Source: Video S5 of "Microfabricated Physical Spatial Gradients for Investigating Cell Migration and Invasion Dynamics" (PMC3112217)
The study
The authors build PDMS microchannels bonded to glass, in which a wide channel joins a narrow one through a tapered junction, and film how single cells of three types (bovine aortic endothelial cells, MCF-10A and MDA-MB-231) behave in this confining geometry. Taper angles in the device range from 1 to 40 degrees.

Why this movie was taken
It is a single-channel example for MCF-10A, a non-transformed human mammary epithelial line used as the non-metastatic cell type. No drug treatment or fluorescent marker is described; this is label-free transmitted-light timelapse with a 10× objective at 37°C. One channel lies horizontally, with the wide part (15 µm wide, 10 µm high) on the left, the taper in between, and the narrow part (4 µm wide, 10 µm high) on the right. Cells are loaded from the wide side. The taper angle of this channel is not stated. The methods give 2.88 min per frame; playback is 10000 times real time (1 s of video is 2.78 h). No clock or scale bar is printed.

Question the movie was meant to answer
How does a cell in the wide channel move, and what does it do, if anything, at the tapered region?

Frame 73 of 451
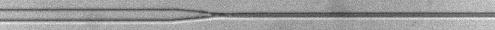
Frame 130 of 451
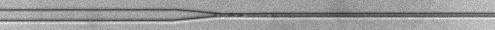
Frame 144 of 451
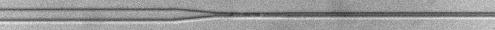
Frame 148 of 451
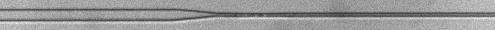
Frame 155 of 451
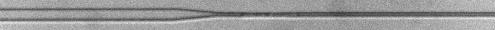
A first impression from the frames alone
Possible second slip-back of the rear during the stall, with the front holding its place. The notes describe one retreat (about frames 52 to 65) and then a rear held near the entrance. In frame 91 a dark transverse feature lies back inside the taper, roughly 10 to 15 µm behind where the rear seems to be in frame 78, and it is no longer there in frame 103. The pale leading part does not appear to retreat at frame 91 and may be slightly farther forward. If real, this differs from the first event, in which both ends slid back: here the cell would stretch while its front stays anchored. The stall would then be repeated failed attempts (tension build-up, rear slip, regrip) rather than a quiet hold. A shed membrane fragment, retraction fibre or single-frame artefact could also explain the feature.

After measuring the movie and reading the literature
Supposed second slip is a faint cell edge
In the one cell filmed, a breast epithelial cell squeezing into a narrow channel slips back once, and a second slip suggested by three still frames is not there: the cell's rear edge stays in place but is faint in two of the three frames.

Tests that cannot be run come first: there is no nuclear or membrane label and no myosin inhibition, so no mechanism can be tested. What can be tested is whether one MCF-10A cell let its rear slip back a second time, by 10-15 µm, while its front held. In this cell it did not.

The dark mark in frame 91 is real, but it is not new and does not vanish by frame 103. It is the cell's rear edge, followed from the approach, through the hold and away after frame 120. S5 is a crop of one channel of S1, so the same cell can be measured in two encodings; this is one cell, not two. Taking the darkest point in each frame separately, with no help from neighbouring frames, the rear lies within 394-398 px in 26 of 26 frames from 78 to 103 in both encodings. It creeps forward about 3 px, and the internal bands go with it. The largest backward difference is 1.5 px, about 2 µm.

The method can see slips. It measures the real first retreat at about 12-15 µm. Artificial slips of 5, 7 and 9 px are found in 19 of 19 positions, and 3 px slips in 17-18 of 19, whereas the real data give 0 of 19 at these sizes.

The likely reason for the impression is contrast. The rear is sharper in frames 81-93 than in 78 or 103. If only a strong edge is accepted, its apparent position is 401, then 395-396, then 405 px: a false slip and recovery of 8-14 µm. That the first reader was misled this way is inference; why the contrast varies is untested.

Some measurements were unhelpful. In frames 104-107 the rear is below 3 noise sd in S1 and cannot be followed. One of 19 windows gave a 2 px hit in S1, at the limit of sensitivity. A simpler edge detector gave 9 px jumps, which came from losing the edge.

So in this cell: one retreat (frames 50-70), a quick partial re-advance (71-75), then a slow hold and exit. This says nothing about other cells. Some in S1 and S2 show repeated excursions or zigzags, which were not tracked. The source paper tracks only a smoothed centre of mass and shows no slip for this cell. Unsuccessful attempts at narrow channels are already described for MDA-MB-231 cells (PMC11338266). Nothing new remains.

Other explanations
(1) True second rear slip of 10-15 µm with anchored front: about 2%; 0 of 19 windows in either encoding, where synthetic slips of 5-9 px are found in 19 of 19. (2) Single-frame or codec artefact: about 1%; the feature is present in 26 of 26 frames in both encodings, so the 'frame 91 alone' test fails too. (3) Shed fragment or retraction fibre: about 2%; the line continues from the rear of the incoming cell and leaves with the cell after frame 120, though frames 104-107 are too faint to follow. (4) Stage movement: excluded for position (x drift 0.25 px or less); focus may still alter contrast.

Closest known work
Nearest: PMC11338266 (opened, passages): MDA-MB-231 in hydrogel channels make repeated protrusions and frequent unsuccessful attempts at nuclear translocation in the narrowest channels; same kind of behaviour as the proposed reading, different cell line and material, no anchored-front rear slip in the passages read. PMC3112217 (source, opened): a slow delay before re-acceleration, compatible with the quiet hold seen here. PMC4796365 (opened, passages): dendritic cells at constrictions, perinuclear Arp2/3 actin. PMC4567073 (opened, one passage): nucleus as limiting factor. Nothing is left as new, because the proposed second slip is not there.

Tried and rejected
A second slip was sought by montage, kymographs, ridge tracking, second encoding, synthetic slips and a prior-free per-frame search: not found. Stage drift, duplicate frames and global intensity: clean. The leftmost-edge detector gave 9 px jumps for the target, traced to edge loss, and was rejected for position; its counts in other channels are not used. In a check the p2 and p3 tracks jump band near frame 72, so their earlier values are not used. Not run, because the data cannot support them: labelled nucleus or membrane and myosin II inhibition.

